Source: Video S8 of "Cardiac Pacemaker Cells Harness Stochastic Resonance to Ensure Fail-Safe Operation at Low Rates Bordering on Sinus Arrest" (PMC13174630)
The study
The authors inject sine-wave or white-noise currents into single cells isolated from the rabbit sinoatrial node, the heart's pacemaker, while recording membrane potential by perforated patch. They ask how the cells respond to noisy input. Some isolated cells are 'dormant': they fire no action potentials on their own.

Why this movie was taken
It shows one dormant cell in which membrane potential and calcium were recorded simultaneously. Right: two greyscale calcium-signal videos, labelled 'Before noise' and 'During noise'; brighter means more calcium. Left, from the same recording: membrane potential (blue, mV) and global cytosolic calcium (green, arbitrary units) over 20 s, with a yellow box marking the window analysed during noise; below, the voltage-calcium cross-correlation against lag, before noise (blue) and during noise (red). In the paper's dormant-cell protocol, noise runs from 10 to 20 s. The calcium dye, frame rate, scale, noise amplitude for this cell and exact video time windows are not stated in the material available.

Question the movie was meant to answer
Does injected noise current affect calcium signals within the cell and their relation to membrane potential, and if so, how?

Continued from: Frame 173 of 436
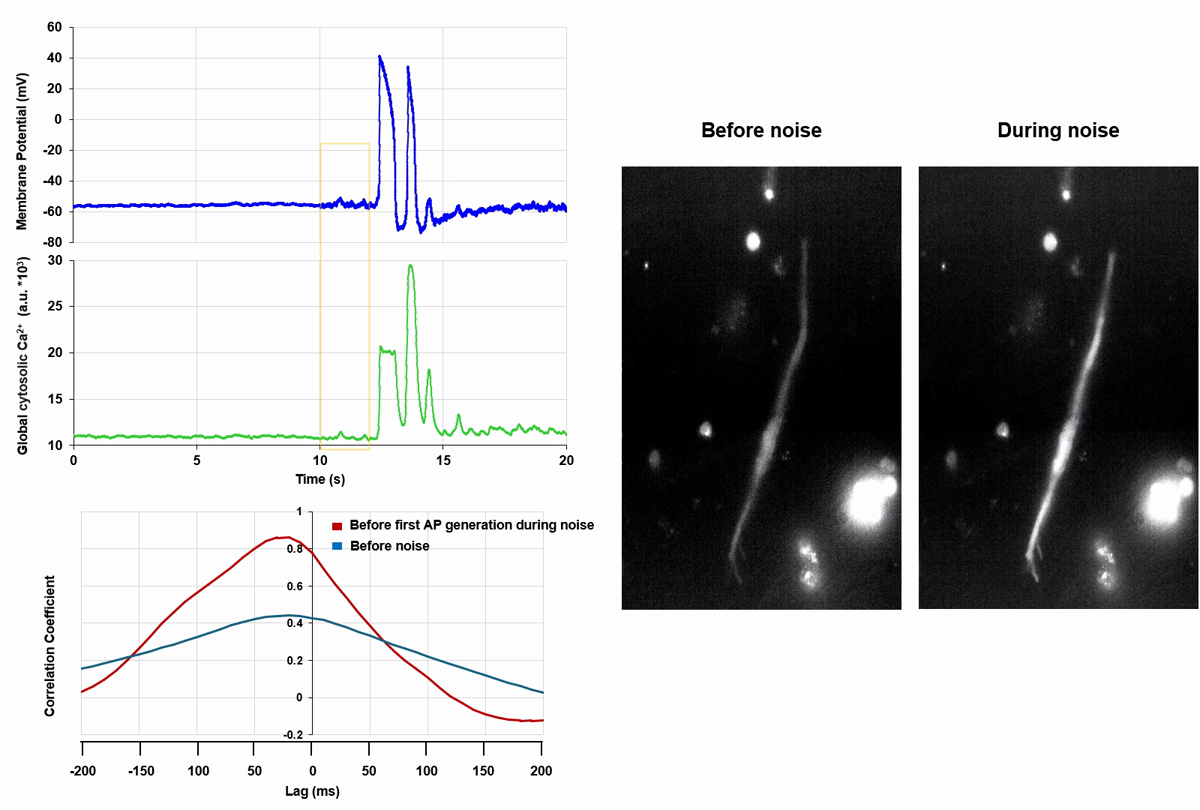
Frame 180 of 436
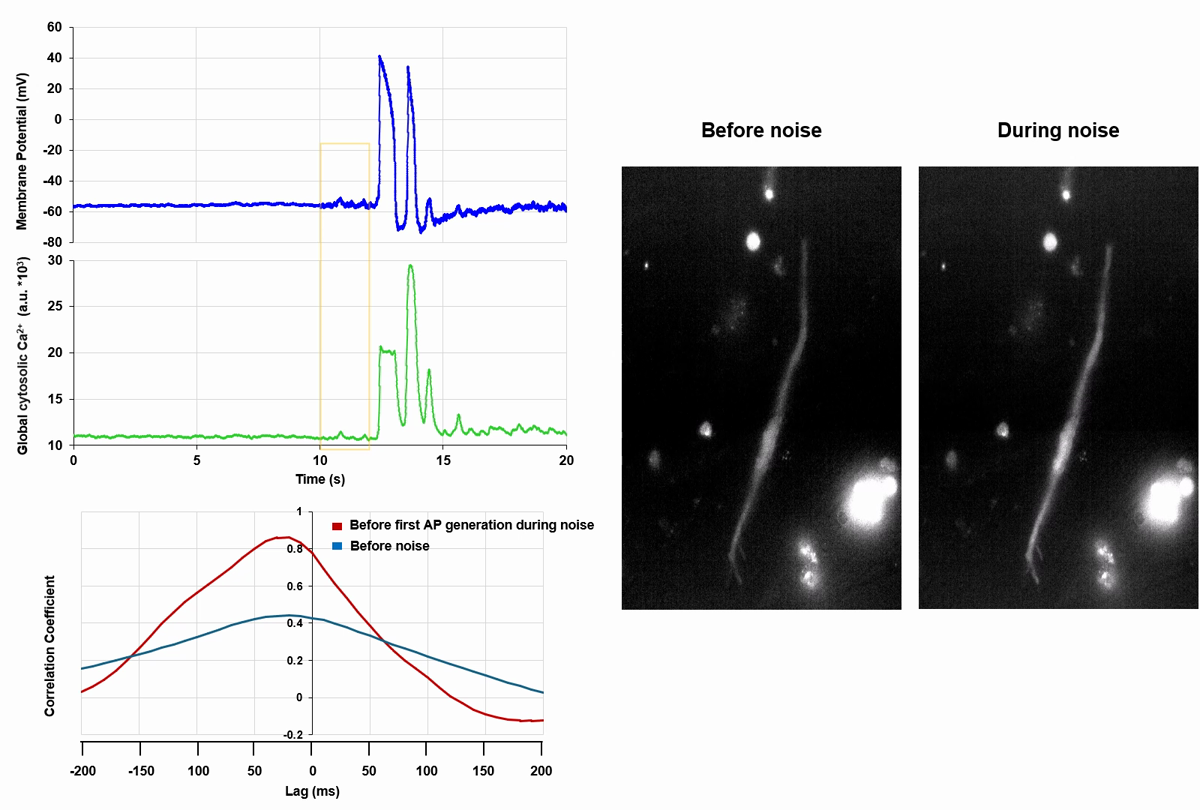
The cell is finishing its second beat, clearing calcium along its whole length as it stretches back almost to its resting length. Calcium falls smoothly, most steeply over the first few frames, but by the end much of the spindle is still about 50% above rest. As it falls, the far end of the long process slides most of the remaining way out and the bend begins to return. Cross-bridges are probably detaching as troponin C loses calcium, letting elastic recoil re-extend the cell.

The swollen middle stays brightest, but it is also brightest before noise, so thickness or dye content explains at least part of this, and slow nuclear clearance is not required.

At about 43 frames per second this takes about 0.16 s, fitting the steep fall in the trace as the membrane approaches -72 mV. SERCA is probably refilling the reticulum, while the exchanger's inward current starts to favour depolarisation. No new local release is visible yet.

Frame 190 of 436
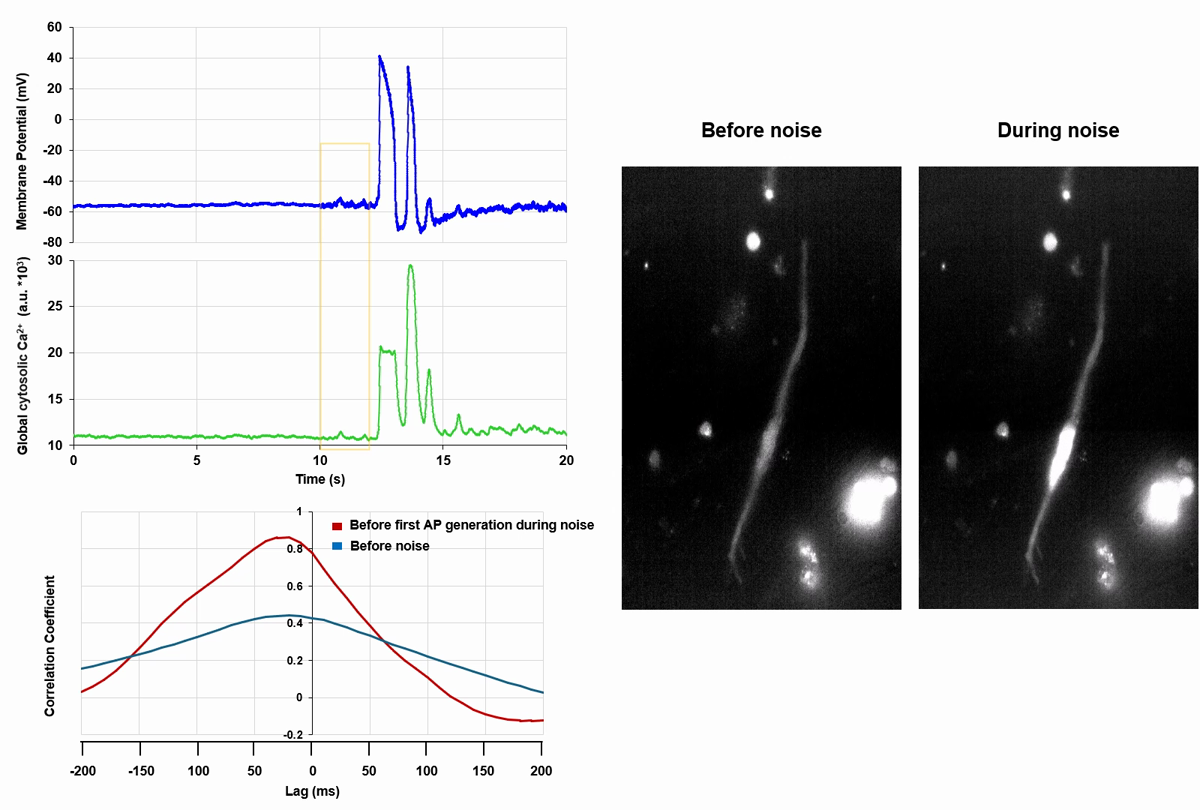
The cell begins a third calcium release, confined so far to its swollen middle. After a few more frames of clearance, calcium rises on the side of the middle facing the forked end, roughly where the second transient began. It fills the middle within about two frames, then creeps toward the forked end while both processes stay dim. This probably reflects refilled reticulum releasing calcium again, with ryanodine receptors recruiting their neighbours. An action potential would be expected to raise calcium throughout the cell, as before.

The release probably matches the trace's third peak, where global calcium reaches about 18 units but voltage climbs only from about -72 to -51 mV. Sodium-calcium exchanger current from this release could drive much of that subthreshold bump, resembling a delayed afterdepolarisation, although noise continues and could contribute or trigger release. The missing whole-cell stage supports the two-stage reading of the second transient: local release alone does not guarantee a beat.

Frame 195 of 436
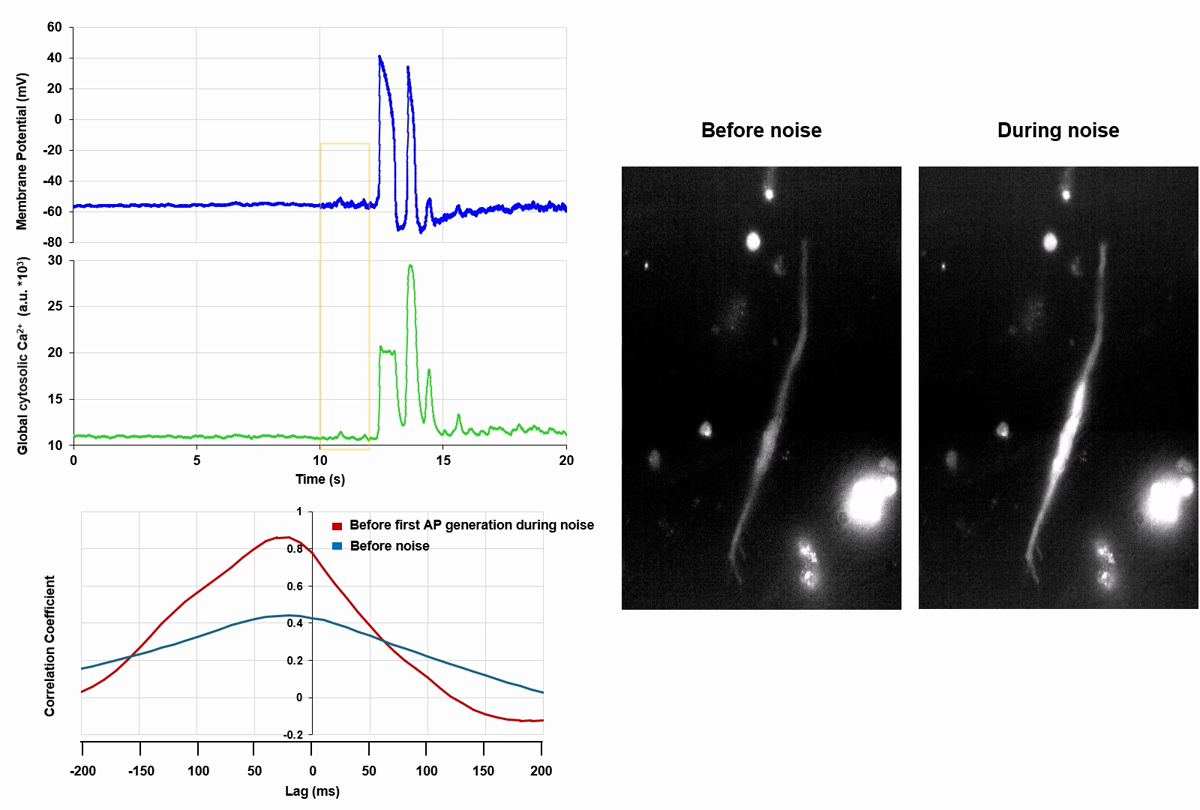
The cell extends its third release beyond the swollen middle, but only part of the long process joins in fully. The segment next to the middle brightens within about two frames, at first separated from it by a dimmer neck, and the two then merge. The boundary stops there. Beyond it, the bend of the process rises only slightly, yet the very tip brightens by about 40%, so the tip responds on its own with a dim stretch between. Toward the forked end, calcium spreads more gradually and weakly.

The neighbouring segment probably has its own cluster of primed ryanodine receptors, ignited by calcium from the middle or by small calcium entry through Cav1.3 or T-type channels as voltage rises toward -51 mV. The tip is too far away for diffusing calcium, so depolarisation or an independent local release is likelier there. In between, receptors may still be refractory or the reticulum only partly refilled.

This release is therefore wider than the middle, but the whole-cell stage is still missing, as the subthreshold trace predicts. The middle is already dimming slightly as removal begins to win. The tip drifts sideways toward its resting place without shortening, so this is late relaxation, not a new contraction.

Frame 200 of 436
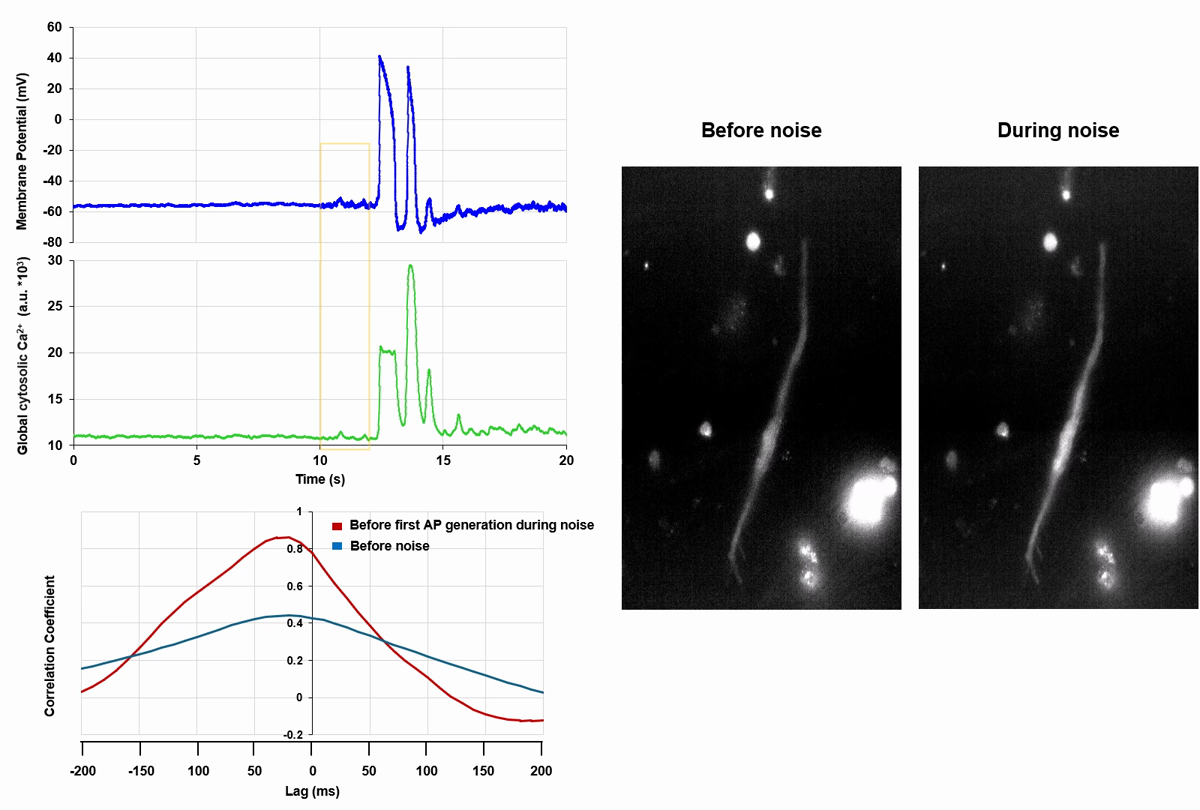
The cell ends its third release without a beat, and removal now outpaces release. Calcium falls steadily in the swollen middle, the adjoining segment of the long process and the far tip. The boundary with the outer half advances no further, so the wave-like release has died out. Ryanodine receptors have probably closed as local stores ran down, while SERCA and the sodium-calcium exchanger lower cytosolic calcium. By the close the middle and the joined segment are both still about 65-75% above rest, so clearance is far from complete.

The trace shows the subthreshold bump subsiding from about -51 mV alongside this calcium peak. Fading exchanger current would produce that, but falling noise current could too. The bump failed at a voltage about as high as the foot of the first action potential, so the membrane may be less excitable, perhaps from residual potassium current or calcium channels still inactivated.

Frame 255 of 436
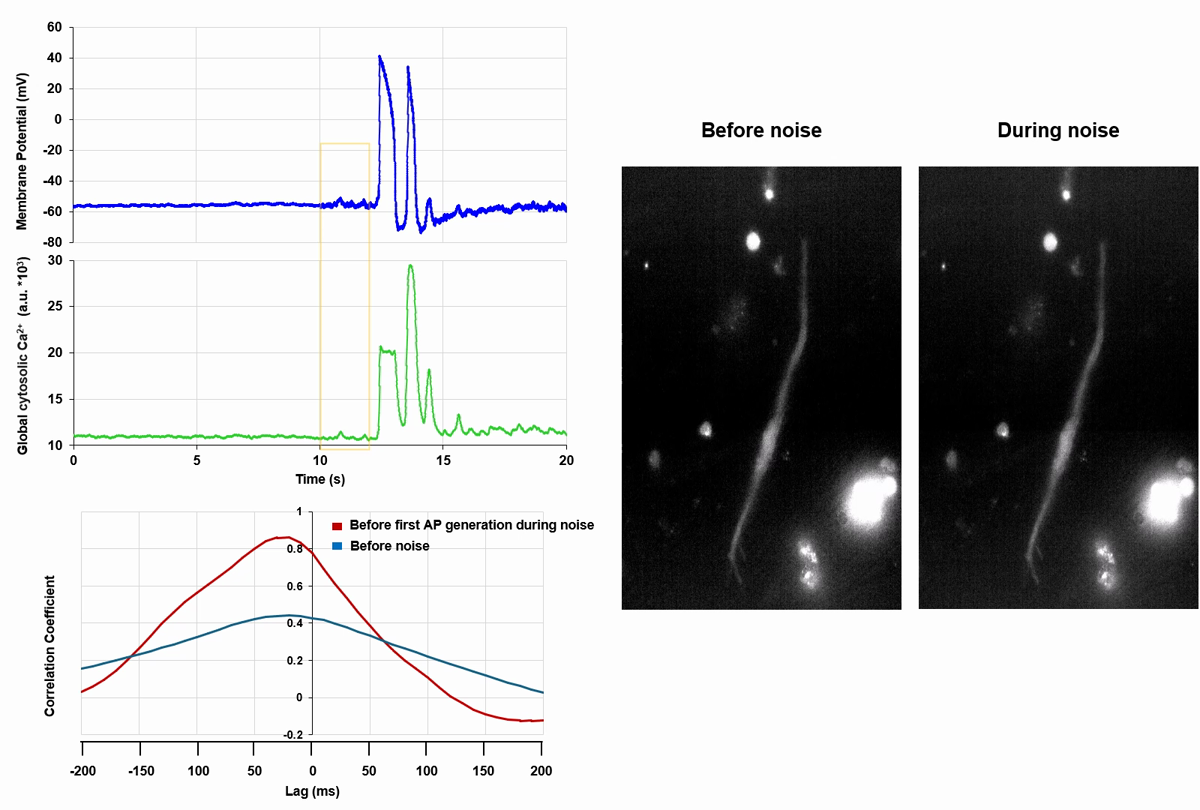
The cell returns toward rest after its third release, then produces two more, a weak one and a larger one. Around frames 217-228, near 15.1 s, the side of the swollen middle facing the forked end brightens, and calcium spreads across part of the middle and fades. From frame 233 the same side lights again. By frame 239 separate spots appear on the other side of the middle and in the long process, and by frame 247 they have merged. The ends rise by only 13-20%, no contraction is visible, and about eight frames later most of the signal has gone.

One site leading the second transient and every release since suggests a ryanodine receptor cluster that is denser, more sensitive or better loaded than its neighbours, while the extra spots show it is not the only one. The trace shows the larger release as a 13-unit peak near 15.6 s, with voltage rising only from about -63 to -57 mV. Counting the weak release, events follow each other about every 0.6-0.7 s, so the site keeps cycling while its output varies, perhaps because the reticulum refills less fully without action potentials to bring calcium in. Exchanger current probably contributes to the bump, though noise could also cause it.

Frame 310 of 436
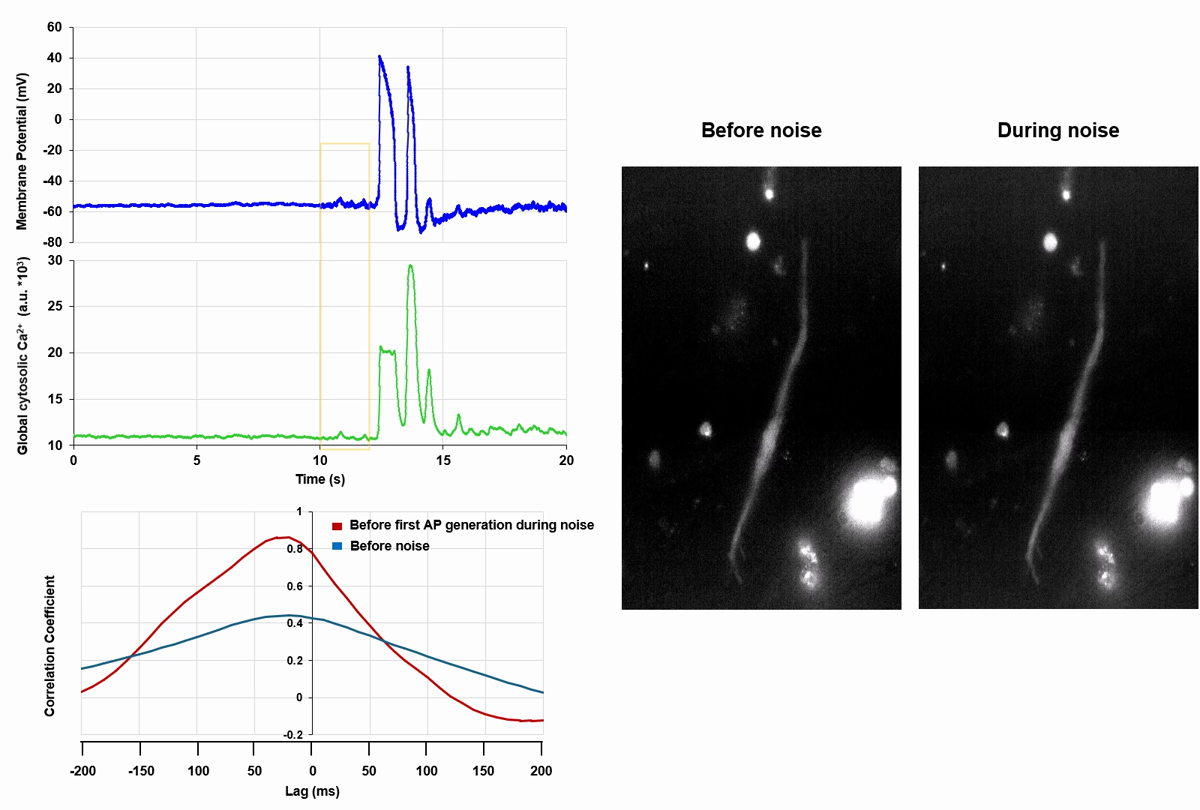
The cell stays below threshold but keeps releasing calcium locally, in three more weak episodes. The first two, near frames 264 and 285, begin on the side of the swollen middle facing the long process, opposite the earlier leading site. Each is followed a few frames later by a rise in the adjoining segment of that process as the middle fades. The third, at frames 298-303, lights both sides of the middle almost together and then fills it. No contraction is visible, and the view before noise shows no matching flashes. Calcium elsewhere also settles some 10-20% above rest by the close.

More than one ryanodine receptor cluster therefore remains active, probably firing from a partly refilled reticulum. The step from middle to neighbouring segment could be local relay of calcium, although noise may prompt each site separately.

The episodes fall near 16.1, 16.6 and 16.9 s, where global calcium sits up to about one unit above its level before noise and voltage drifts slowly up toward -58 mV. Any exchanger current would therefore be small. Spacing of 0.4-0.5 s shows release becoming more frequent but weaker.

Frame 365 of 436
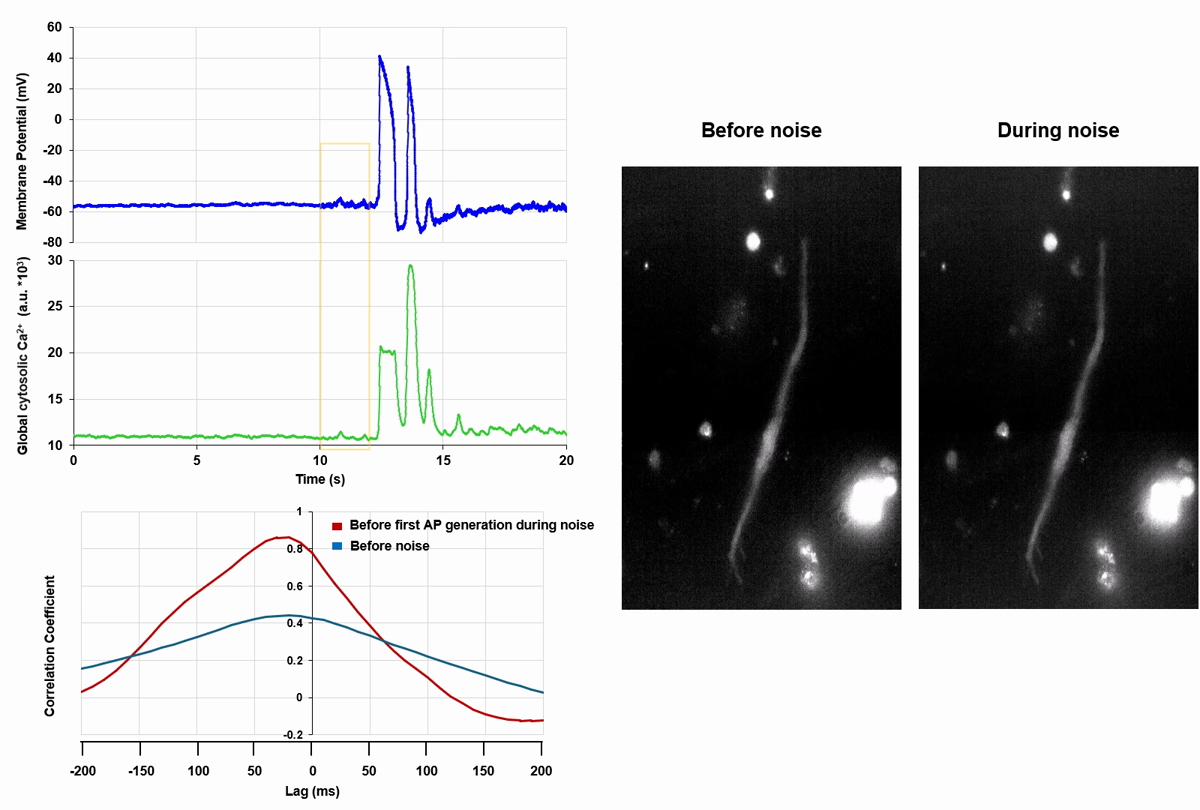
The cell stays below threshold, but its calcium keeps fluctuating, now over most of its length. It begins still raised by about 15-25%, with a brighter patch in the swollen middle near frame 317, and sinks to 4-11% above rest by about frame 336. A new rise starts in the middle near frame 340, brightens the side facing the forked end by frame 348 and peaks near frame 352, when the adjoining long process is up about 40% and the process toward the fork about 30%, with the tips up less. A last spot follows on the side of the middle facing the long process near frame 357. The view before noise shows nothing comparable.

The peak matches the trace's 12-unit bump at 18.1 s, when voltage reaches about -56 mV. Such broad, weak rises resemble the response just before the first beat more than the focal releases, and could reflect small calcium entry, scattered reticulum release, or both.

Voltage is back near its level before noise, yet no beat follows and the cell does not shorten. Returning to that voltage is therefore not enough to restore firing. Partly depleted stores, incomplete channel recovery or a less favourable run of noise could each explain it.

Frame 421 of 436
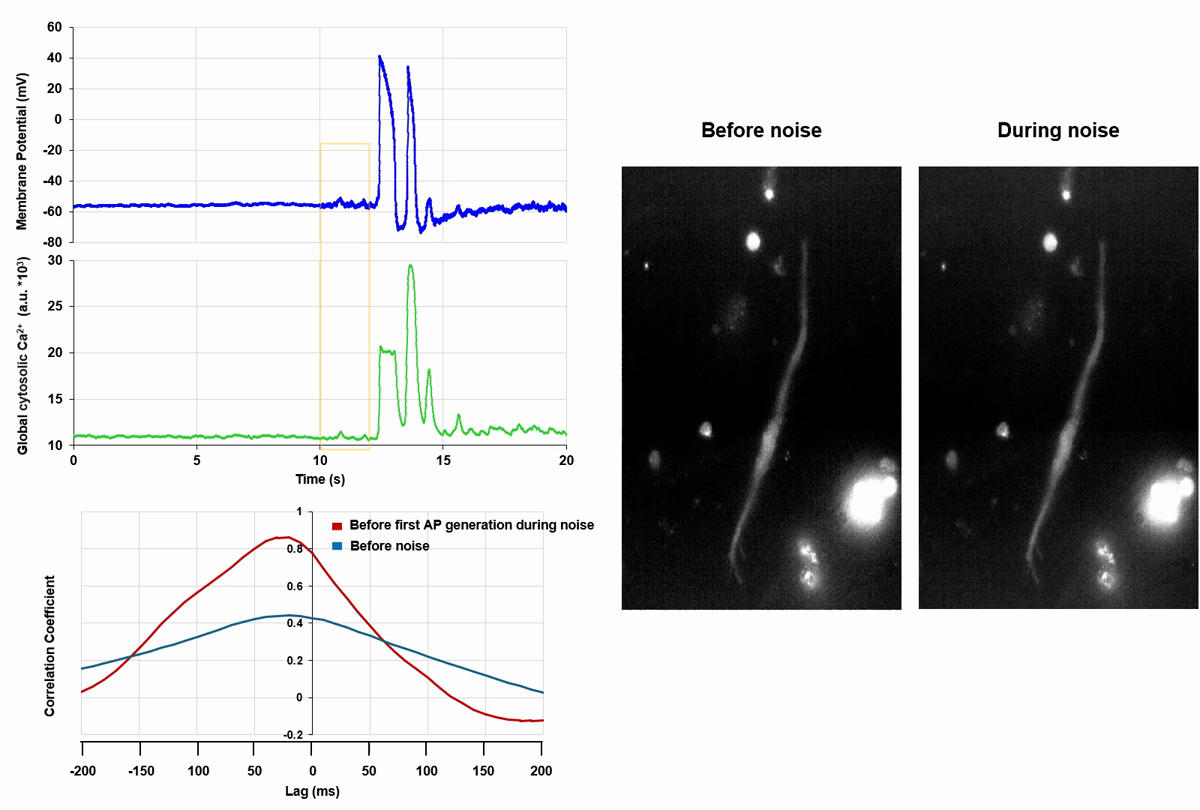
The cell stays below threshold while small calcium rises keep recurring with its voltage fluctuations. The side of the swollen middle facing the forked end brightens near frame 372. A rise along the whole cell follows near frame 378, up about 20-30% in the middle and both adjoining processes and 13-19% at the ends. The fork-facing side brightens again near frame 386. After a lull near frame 397, a smaller broad rise peaks near frame 407 and then declines. No front spreads and the cell does not shorten.

In the trace these fall near 18.7 and 19.4 s, where calcium bumps of up to about one unit above its level before noise coincide with depolarisations to about -55 mV. The pairing seen before the first beat therefore persists, with a weak focal site still firing inside the broader rises. Small calcium entry on each depolarisation could produce this, as could scattered reticulum release whose exchanger current helps depolarise the membrane.

The noise probably continues, so its presence alone does not guarantee firing. Two beats early on and none now suggest that success depends on the noise sequence and the cell's recovery state, though one cell cannot separate these.

